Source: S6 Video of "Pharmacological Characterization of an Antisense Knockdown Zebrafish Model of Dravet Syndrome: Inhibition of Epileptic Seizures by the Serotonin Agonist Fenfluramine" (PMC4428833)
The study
The authors inject a morpholino against scn1Lab, the zebrafish orthologue of the sodium-channel gene SCN1A, into one- to two-cell embryos. They examine the behaviour and brain activity of the larvae and test anti-epileptic drugs on them.

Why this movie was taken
It is one of a set of close-up recordings meant to capture behaviour too subtle for the automated tracker. The set covers scn1Lab morphants, control larvae prevented from filling their swim bladders with air, and ordinary control larvae, each at 5 and 6 days post fertilization (dpf). This one shows a single ordinary control larva at 6 dpf; controls received a control morpholino (9 ng), and no drug is mentioned. The larva is free in embryo medium at 28°C in a round glass well (inner diameter 7 mm, depth 2 mm), filmed through a stereomicroscope. Greyscale, no fluorescent marker, single panel. Exposure 10 ms, one frame every 200 ms, 20 s in total. No scale bar or clock is printed.

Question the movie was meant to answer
How does a control larva at 6 dpf behave in the well, in posture and movement, over 20 s?

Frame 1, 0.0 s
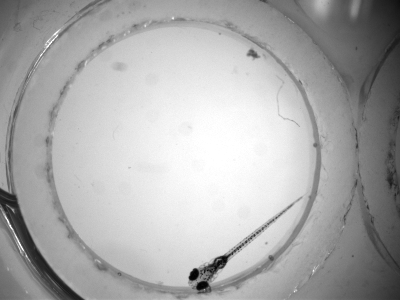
The system is a free-swimming zebrafish larva at 6 dpf, an age at which brain, spinal cord and trunk muscle already produce complete behaviours. In larval zebrafish generally, reticulospinal neurons in the hindbrain trigger spinal circuits that contract left and right muscle segments alternately, giving short swim bouts separated by glides and rests. The inner ear's vestibular signals, together with an air-filled swim bladder, keep the back uppermost. Voltage-gated sodium channels such as scn1Lab carry the action potentials behind this; when scn1Lab is lost, inhibitory neurons are thought to be especially affected, so activity can become seizure-like. This larva received a control morpholino, so it should show the normal pattern against which morphant posture and movement are judged.

At this moment the larva holds itself upright and straight, its head by the wall and its tail reaching back along a chord of the well. Both pigmented eyes show on either side of the head, as expected when the back faces up, and the trunk has no bend that would mark an active tail beat. It is probably resting between bouts, though a single 10 ms exposure cannot exclude a slow glide. Its position by the wall fits the edge preference known in larvae, but one frame cannot establish it.

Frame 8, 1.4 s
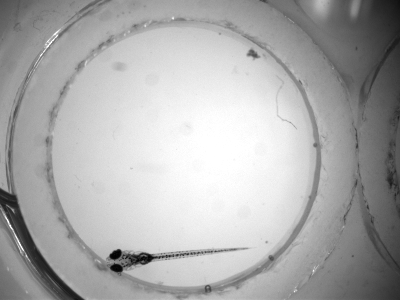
The larva makes two short swim bouts separated by a rest, the beat-and-pause rhythm expected of a healthy nervous system at this age. The first bout shows directly: at 0.2 s the tail is curved and blurred by its own beat while the trunk near the head stays stiffer. By 0.4 s the body is straight and the larva then holds its place until about 1.0 s. A second move is complete by 1.2 s, its tail beat falling between exposures, and the larva is at rest again now. Each bout carries it about a third of a body length and turns its heading away from the glass, so it follows the curve of the wall. The turn probably comes from slightly stronger tail bends on one side, perhaps guided by touch or sight of the wall.

Both eyes stay visible on either side of the head once it stops, so balance survives each bout. The bouts end cleanly, with no sustained bending or shaking. The earlier reading of rest fits: the first beat came soon after.

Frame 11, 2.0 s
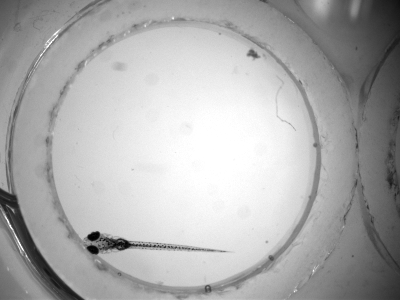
The larva rests until 1.6 s, then makes a third bout that is over, at least in its active tail beating, by 2.0 s. At 1.8 s the tail holds an S-shape, bent one way nearer the trunk and the other way toward the tip, and its motion smears even a 10 ms exposure. Opposite bends at the same instant fit a contraction wave passing tailward, with left and right muscle segments firing out of phase. In larval zebrafish, commissural inhibitory neurons in the spinal cord enforce that alternation.

The head has barely moved at 1.8 s, so this is probably early in the bout. By 2.0 s the body is straight, about a fifth of a body length further on, and has turned roughly 10° away from the nearby wall. The gentle bend and small turn suggest a slow routine swim rather than an escape. The three bouts were first seen at 0.2, 1.2 and 1.8 s, so the interval has varied from about 1.0 to 0.6 s, each known only to within one frame. An upright, straight posture follows each bout, with no sign of convulsion.

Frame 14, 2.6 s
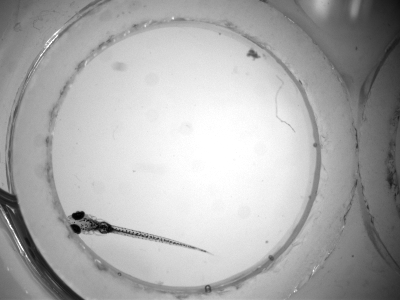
The larva rests, then makes a fourth bout, keeping its beat-and-pause rhythm. It holds position through 2.4 s with the tail straight, which supports the earlier reading that the third bout had ended by 2.0 s. By 2.6 s it has moved about a sixth of a body length and turned roughly 8–10° further away from the glass ahead. The tail beat itself fell between exposures. A slight curve remains toward the tail tip, on the wall side, so the bout is probably just ending.

The body has shifted obliquely to its own axis, along the curve of the wall, with the snout still beside it. Thrust was probably deflected as the head met or neared the glass, so contact may do part of the turning, alongside any asymmetric tail beat.

Both eyes still show evenly, and the rounded outline behind the head, probably the swim bladder, stays on the midline. The larva therefore remains upright without visible rolling, despite working against the wall.

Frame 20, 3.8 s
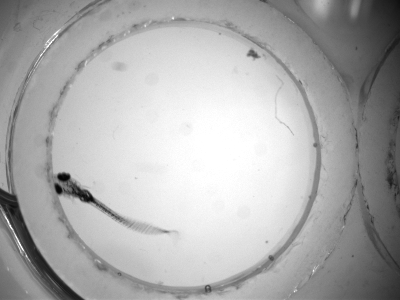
The larva rests, then makes a fifth bout and starts a sixth, still working its way around the wall. It holds still from 2.6 to 3.0 s, confirming that the fourth bout had ended. At 3.2 s the rear tail is sweeping, and by 3.4 s the body is straight again, about a sixth of a body length on and turned roughly 10°. The sixth bout is under way at 3.8 s, with the head already moved a little over a tenth of a body length. This time the head blurs slightly too, suggesting a more vigorous beat.

In both exposures the tail bends mainly to the larva's right, the side away from the wall and the side it turns toward. This supports a right-biased motor drive, though two snapshots cannot show the whole beat, and the glass probably still redirects thrust. The right pectoral fin stands out from the body at 3.2 s; larvae usually beat these fins in slow swims, so this fits routine swimming rather than escape. Both eyes remain visible, so balance holds.

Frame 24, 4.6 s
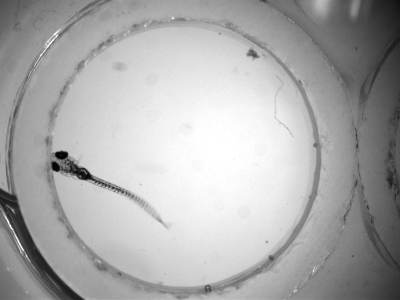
The larva finishes its sixth bout, rests, and is in a seventh at 4.6 s. Most of the sixth bout's travel was already over at 3.8 s, because the head advances only about a twentieth of a body length more by 4.0 s. The body is then straight and holds position through 4.4 s, suggesting that motor drive to the trunk muscles stops cleanly.

By 4.6 s the rear tail is blurred by its beat and bends to the larva's left, toward the wall. This weakens the earlier case for a right-biased drive: the sampled bends now include both sides, as expected of alternating muscle contraction. The head has slid about a tenth of a body length along the glass with little rotation, so the wall probably redirects forward thrust sideways.

The right pectoral fin stands out during both beats and lies closer to the body at rest, fitting fin use in slow swimming. Both eyes stay visible, with no sign of rolling.

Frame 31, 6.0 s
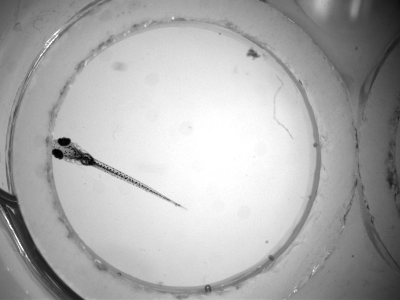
The larva ends its seventh bout, rests, then makes an eighth that gains it little distance, because it is swimming into the wall. After 4.6 s the head slips only about another fiftieth of a body length. The tail is straight by 4.8 s and the larva holds position through 5.2 s, so the pause is a real rest.

At 5.6 s the tail carries opposite bends along its length, and the tail fin smears into a fan within one exposure. This supports a tailward wave from alternating left and right muscle contraction. By 5.8 s it is straight again, and it stays still at 6.0 s.

The head has moved only about 6–7% of a body length, sideways along the glass, with a turn of no more than a degree or two. The strong beat makes weak motor drive an unlikely cause; the glass probably blocks forward thrust and leaves a small sideways slip. Both eyes remain visible, so the larva stays upright, and the clean stop shows no convulsive after-movement.

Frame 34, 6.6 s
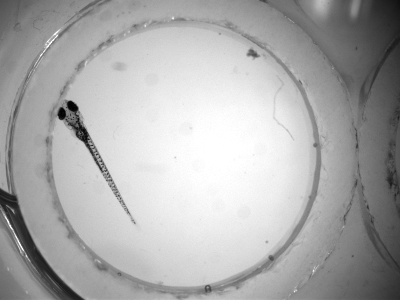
The larva rests through 6.2 s, then makes a ninth bout that turns it out of the nearly head-on contact that blocked the eighth. By 6.4 s its head has already swung about 25° to the right and blurs along with the whole body, so this beat is more vigorous than most before it. The trunk bends right while the tail bends left, again fitting a tailward wave of muscle contraction. By 6.6 s it is straight, about a quarter of a body length on and turned roughly 35° in all, well beyond the earlier 10° turns. The early rightward trunk bend suggests a motor drive biased to that side, probably helped by wall contact. The S-shape and limited turn favour a routine turn over an escape.

Both eyes remain visible, but the swim bladder now lies slightly toward the wall and more of the left flank shows. The larva has probably rolled a little during the turn, and the next frames should show whether its balance reflexes correct this.

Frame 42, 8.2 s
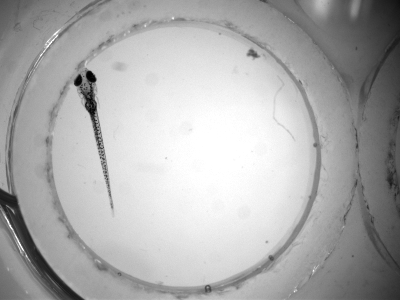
The larva levels itself, then makes two more bouts around the wall and tilts again after them. From 6.6 to 7.2 s it rests still slightly rolled, with its swim bladder toward the wall and its left flank exposed. By 7.4 s a tenth bout has moved it about a tenth of a body length and turned it roughly 4° right. The bladder is now close to the midline, both pectoral fins stand out, and the flank is less exposed. Because the tilt persisted through the pause and mostly disappeared with the bout, righting was probably active, with vestibular signals adjusting fin and trunk muscle output; contact with the glass may also have helped.

The larva then rests through 8.0 s, and a slight tilt to the same side creeps back as its fins fold in. An eleventh bout by 8.2 s carries it about a sixth of a body length, turns it another 13° or so to the right and leaves it more tilted, though less than at 6.6 s. Both tail beats largely escaped the exposures. Balance is therefore being adjusted repeatedly rather than restored once. The roll stays small, unlike a lasting loss of balance, and the pauses still show no convulsive movement.

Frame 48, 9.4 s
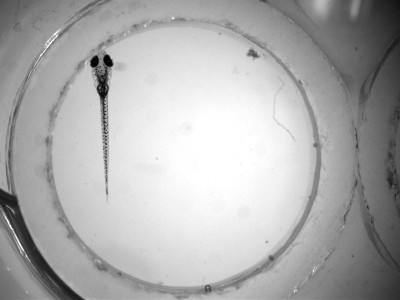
The larva rests, makes a twelfth bout and rests again, still following the wall in routine swimming. It holds position from 8.2 to 8.8 s, confirming that the eleventh bout had ended almost completely by 8.2 s. By 9.0 s it has advanced about 15% of a body length and turned roughly 9° to the right, and it then stays straight and still through 9.4 s. The whole tail beat fell between exposures, so it cannot show whether a right-biased motor drive caused the turn.

The head moved obliquely to the body axis, along the curve of the glass. This again suggests that the wall redirected thrust, probably alongside some tail asymmetry. About 0.8 s separates this bout from the last, matching the earlier rhythm.

The small roll present at 8.2 s lasts through that rest, with the swim bladder and back stripe slightly toward the wall. It has largely eased by 9.0 s, leaving only a trace through 9.4 s. As at 7.4 s, the levelling comes with a bout, which fits balance reflexes acting through fins and trunk muscle, although the glass could also have nudged the body upright. The still pauses show no convulsive movement.

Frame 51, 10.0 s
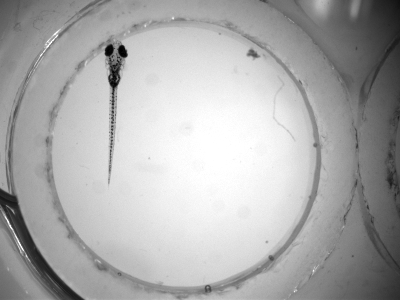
The larva rests through 9.6 s, then makes a thirteenth bout along the wall and is nearly still again by 10.0 s. By 9.8 s it has moved about a tenth of a body length and turned roughly 5° to the right. It slips less than 1% of a body length more by 10.0 s, so muscle thrust has probably ended. The strong phase of the beat again escaped the exposures, and the tail is already back to the nearly straight line it holds at rest. The interval of about 0.8 s keeps the earlier rhythm, and no shaking follows.

The pigment stripe along the back now lies centrally, with similar flank on either side, so the trace of roll left at 9.4 s is gone. This further levelling with a bout again fits balance reflexes acting through fins and trunk muscle, although contact with the glass could also contribute.

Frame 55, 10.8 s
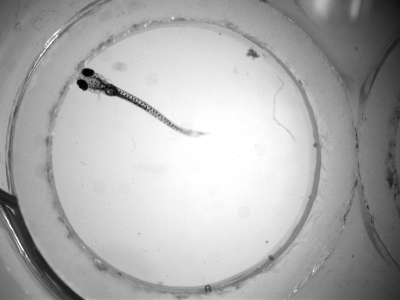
The larva rests through 10.4 s, then reverses its turning direction, swinging left toward the glass after a long run of right turns. By 10.6 s it has turned about 18° left with its head almost in place, the tail tip bent left and the right pectoral fin held out. By 10.8 s it has turned roughly 65° in all, the largest turn so far, and nearly faces the wall. The rear tail now bends right and is blurred, so it is still beating.

The opposite tail bends again fit alternating muscle contraction. The body is sharp at 10.6 s, so this may be one prolonged bout or two in quick succession. The wall should deflect the head rightward, so a left turn against it points to a left-biased motor drive. In larval zebrafish, hindbrain circuits hold turns to one side for several seconds and then switch, which may be happening here.

Both eyes remain visible, though uneven flanks suggest a slight roll. The controlled beat does not look convulsive.

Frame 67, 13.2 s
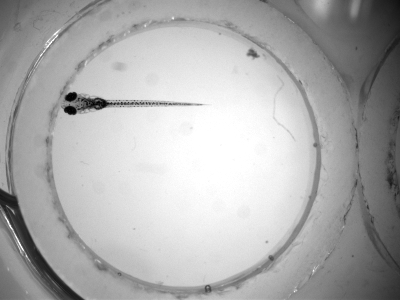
The larva finishes its large left turn, rests, then makes two gentler bouts that carry it back along the wall in the opposite direction. Its tail is straight by 11.0 s, and it holds position through 12.0 s, a longer pause than most. By 12.2 s it has moved about 6% of a body length and turned roughly 7° left, its beat falling between exposures. After another rest the next beat is caught at 13.0 s: the rear tail bends sharply left, by about 50°, and the fin smears into a fan, while the head has gained only about 5% of a body length. By 13.2 s the tail is straight, the head is about 12% of a body length further on, and this bout has turned it some 20° left.

The continued left turns, and the left bend at 13.0 s, fit the suggested switch in hindbrain turning state. They are weaker evidence than the first reversal, because one exposure cannot show both sides of a beat, and the head now meets the glass slightly left of perpendicular, so contact would also deflect it leftward.

The slight roll persists through the rests, but by 13.2 s the back stripe and swim bladder lie on the midline with matching flanks. As at 7.4 s, levelling accompanies a bout, so vestibular reflexes probably correct posture during movement. The still pauses show no convulsive activity.

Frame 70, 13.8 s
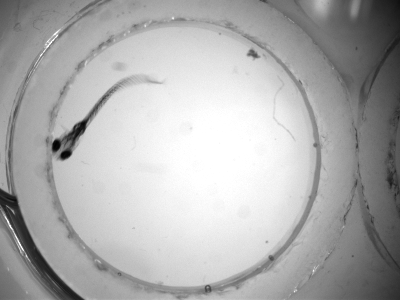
The larva rests, then makes a vigorous left turn that carries it further along the wall, still in its new direction. It stays straight, level and still through 13.6 s, so the last bout had ended. By 13.8 s its head has advanced about a third of a body length and turned roughly 50° left. The head and trunk blur, and the rear tail smears as it beats, so muscle drive is still active.

The tail curves to the left, the inside of the turn. Together with the large rotation, this strengthens the case for a left-biased hindbrain drive, although one exposure does not show the whole beat and the glass at the right side of the head would also push it left. The right pectoral fin stands out again. The open tail curve suggests a strong routine turn, but a weak escape cannot be excluded at this frame rate. Both eyes remain visible, so there is no large roll; blur hides any small tilt.

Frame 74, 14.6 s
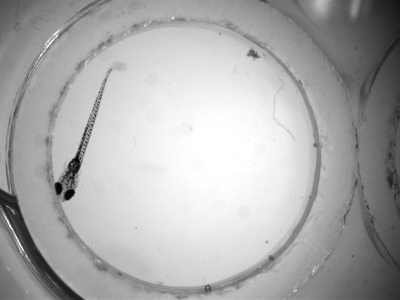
The larva finishes its strong left turn, rests, then makes a gentler bout further along the wall that leaves it rolled. By 14.0 s its tail is straight and its head has gained about another tenth of a body length, with only a few degrees more rotation; it then holds still through 14.4 s. This clean stop favours a vigorous routine turn over an escape at 13.8 s, without ruling one out.

By 14.6 s the larva has advanced about a fifth of a body length and turned roughly 16° left. Its body is sharp with the tail nearly straight, so the bout is probably ending. The left turn fits a continuing left-biased hindbrain state, but the right side of its head lies along the glass, which would steer it left anyway.

The interval of about 0.8 s matches the earlier rhythm. Balance is less steady: a faint tilt is present from 14.0 s, and by 14.6 s the swim bladder lies toward the wall, on the larva's right, and more of the right flank shows. This is about as large as the roll at 6.6 s but to the other side. The turn itself or the pressure of the glass on the head could have caused it. Both eyes stay visible, so the back is still mostly up, and no shaking followed.

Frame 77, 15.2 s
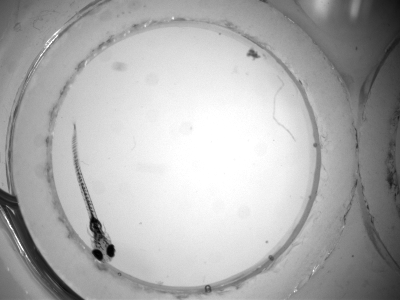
The larva rests briefly, then makes its most far-reaching bout so far, still following the wall in its new direction. It slips only about 1% of a body length by 14.8 s, confirming that the previous bout was ending at 14.6 s, then holds still through 15.0 s. By 15.2 s its head has moved about half a body length and turned roughly 37° left.

The tail's pigment is smeared crosswise and its rear part still curves left, so it is probably still moving late in the beat. The turn continues the suggested left-biased hindbrain state, but the glass at the right side of the head would steer it the same way. The long travel probably reflects stronger muscle drive, helped by a heading that now lies more along the wall.

The roll seen at 14.6 s persists unchanged through the rest to 15.0 s, with the swim bladder toward the wall. By 15.2 s both pectoral fins stand out, the bladder is close to the midline and the eyes show more evenly. Levelling has again come with a bout, so fins and trunk muscle probably righted the body as it swam. The preceding pause shows no shaking.

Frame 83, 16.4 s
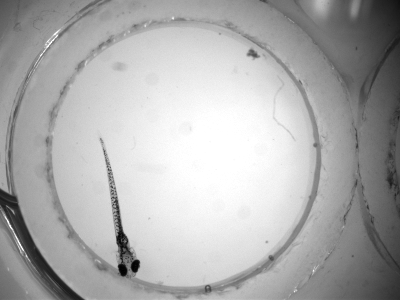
The larva ends its long bout, rests, then beats strongly but gains only modest distance, turning slightly right after the run of left turns. By 15.4 s its tail is straight and its head only about 6% of a body length further on, so most of the travel was over at 15.2 s. It then holds still through 16.0 s.

At 16.2 s the head has yawed about 15° right, toward the glass, while the tail bends right and its tip smears into a fan, showing strong muscle drive. By 16.4 s the head has slid about 14% of a body length along the wall, leaving the trunk roughly 12° to the right of its earlier line. Contact at the right of the head should steer it left, so this weakens the idea of a sustained left-biased hindbrain state; one small turn cannot show a switch.

At 16.4 s the swim bladder and the dark trunk stripe lie to the larva's left, away from the wall, and more of the left flank shows, so the beat has left it rolled about as much as at 6.6 s. Both eyes stay visible. The faint tail tip may still be moving, but nothing looks convulsive.

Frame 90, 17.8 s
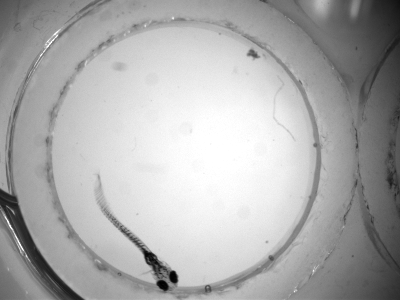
The larva rests, turns left again in one bout, rests, and is now in another, so the small right turn around 16.2 s did not start a lasting change of direction. It holds position through 16.8 s, showing that the vigorous bout had essentially ended by 16.4 s. By 17.2 s its head has moved about a fifth of a body length and turned roughly 23° left. The isolated right turn is compatible with a left bias that varies between bouts, but the glass at the right of the head could also steer it left.

The larva is still from 17.2 to 17.6 s. At 17.8 s the trunk bends slightly right while the smeared rear tail bends left, again fitting a tailward wave of alternating muscle contraction. The head has gained about a tenth of a body length, and the right pectoral fin stands out, as in earlier routine swims.

The roll of 16.4 s is nearly gone by 16.8 s although the larva has not moved off or beaten its tail, so levelling does not require a bout. In other larvae a slight trunk bend near the swim bladder rights the body without swimming [PMC10006170]; that reflex may act here, but the bend is too small to identify. The pauses show no convulsive movement.

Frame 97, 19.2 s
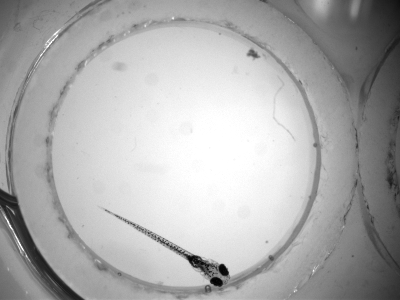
The larva ends its bout, rests, then makes two more routine swims along the wall, at a slightly quicker rhythm of about 0.6 s. By 18.0 s its tail is straight and its head about 6% of a body length further on, and it holds still through 18.2 s. At 18.4 s only the rear tail has begun to bend and blur, so the next bout is just starting. By 18.8 s this has carried it about a sixth of a body length and some 13° left. At 19.0 s the rear tail bends right and the fin smears into a fan, yet by 19.2 s the larva has gained only about 12% and 4–5° left.

These turns roughly match the wall's curvature, so the larva still meets the glass at 40–47°. Contact steering could therefore explain them without a left-biased hindbrain drive. Both eyes remain visible, and the quicker rhythm brings no convulsive movement: the tail straightens cleanly after each bout.

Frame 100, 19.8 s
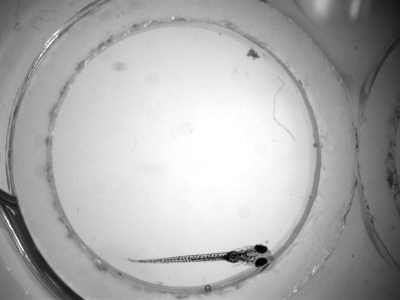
The larva rests, then makes another left-turning bout along the wall. It stays straight and still through 19.6 s, confirming that the previous bout had ended by 19.2 s. By 19.8 s its head has moved about 30% of a body length and turned roughly 33° left. The main beat escaped the exposures; the small leftward hook left at the tail tip is probably from the last stroke.

The turn exceeds the 20° or so by which the wall curves over this distance. Contact steering that merely follows the curve no longer fully accounts for it, so a left-biased hindbrain drive regains some support, although stronger thrust against the glass could also swing the head.

The swim bladder lies slightly toward the wall, a small tilt that has changed little since about 17.2 s, less than the rolls at 6.6 and 14.6 s. Over nearly 20 s this control larva has made about 25 discrete bouts, staying upright apart from slight rolls, with no visible convulsive movement. Seizure activity in the brain would need an electrical recording to exclude.

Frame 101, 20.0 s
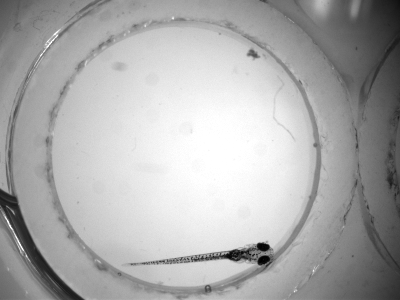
The larva is finishing its last bout and settling back toward rest. After 19.8 s its head advances only about 2–3% of a body length and turns 2–3° further left, while the leftward hook at the tail tip straightens out. This supports reading that hook as the end of the last stroke: motor drive to the trunk muscles has probably stopped, leaving a short slip that water drag quickly damps. With no later frame, complete rest cannot be confirmed.

Both eyes remain visible on either side of the head, so the larva is still upright, and nothing suggests shaking.

Over 20 s this control larva shows brief, cleanly ending bouts, pauses, and mostly level posture with small rolls that it corrects. Its constant wall contact is weaker evidence of an edge preference than it may seem, because the well is only about two body lengths across.

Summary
In zebrafish larvae generally, hindbrain neurons trigger spinal circuits that alternate left and right muscle contraction, sending bends down the tail. Fins and vestibular reflexes help keep the back up. This control larva expressed that system as about 25 discrete bouts in 20 s, usually 0.6–1.0 s apart as sampled, with still, straight rests between them and one longer gap after 10.8 s. S-shaped tails at 1.8 and 5.6 s fit a tailward contraction wave.

From 0 to 10 s it worked around the wall, mostly turning right; a beat at 5.6 s gained little distance against the glass. At 10.6–10.8 s it swung about 65° left, then followed the wall back the other way. Vigorous left turns came at 13.8 and 15.2 s, with a small right turn at 16.2 s. Small rolls recurred, clearest at 6.6–7.2, 10.8–12.8, 14.6–15.0 (to the other side) and 16.4 s, and each later eased. By 20.0 s it was straightening after a last bout.

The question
The control larva swims in short, cleanly ending bouts along the wall, with its back mostly up. The movie answers clearly for this individual's gross posture and bout pattern. Rest shows at 2.6–3.0, 6.6–7.2 and 11.2–12.0 s; tail beats at 0.2, 4.6, 5.6 and 13.0 s; stronger turns at 6.4, 10.8, 13.8 and 15.2 s. Both eyes remain visible, and no sustained bending or convulsive shaking appears. It answers only partly for controls generally: this is one larva for 20 s, with no morphant beside it, and the single 5 dpf control of the same set moves less often, about 15 times in 20 s. Frames 200 ms apart miss most tail beats and could miss brief twitches, and brain activity was not recorded.

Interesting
First, turns were mostly rightward before 10.6 s and leftward afterwards. Hindbrain turning circuits may have switched state; in other larvae runs of same-side turns last about 6 s on average [PMC4841782]. Confidence is moderate for the first reversal, which began against expected wall deflection, but low for later turns, which the glass could steer. That study left out turns within 1 cm of the edge, and in this well every turn is closer than that. High-speed tracking in a large arena, with hindbrain calcium imaging in a tethered larva, would test this.

Second, rolls often lasted through a rest and eased with the next bout, as at 7.4, 9.0, 13.2 and 15.2 s. The roll at 16.4 s, however, was nearly gone by 16.8 s without a tail beat. The larva may therefore level itself both ways; larvae are known to right themselves by swimming and, without swimming, by a slight bend near the swim bladder [PMC10006170]. Confidence is low to moderate, because wall contact could tip or right the body and the rolls are small. Side-view high-speed filming away from walls, with and without vestibular input, would test it.

Third, bouts continued at a similar rhythm even when the glass blocked progress, as at 5.6 s. Bout timing may depend little on distance gained. Confidence is low. A virtual-reality assay altering visual feedback, plus contact-controlled free swimming, could test it.

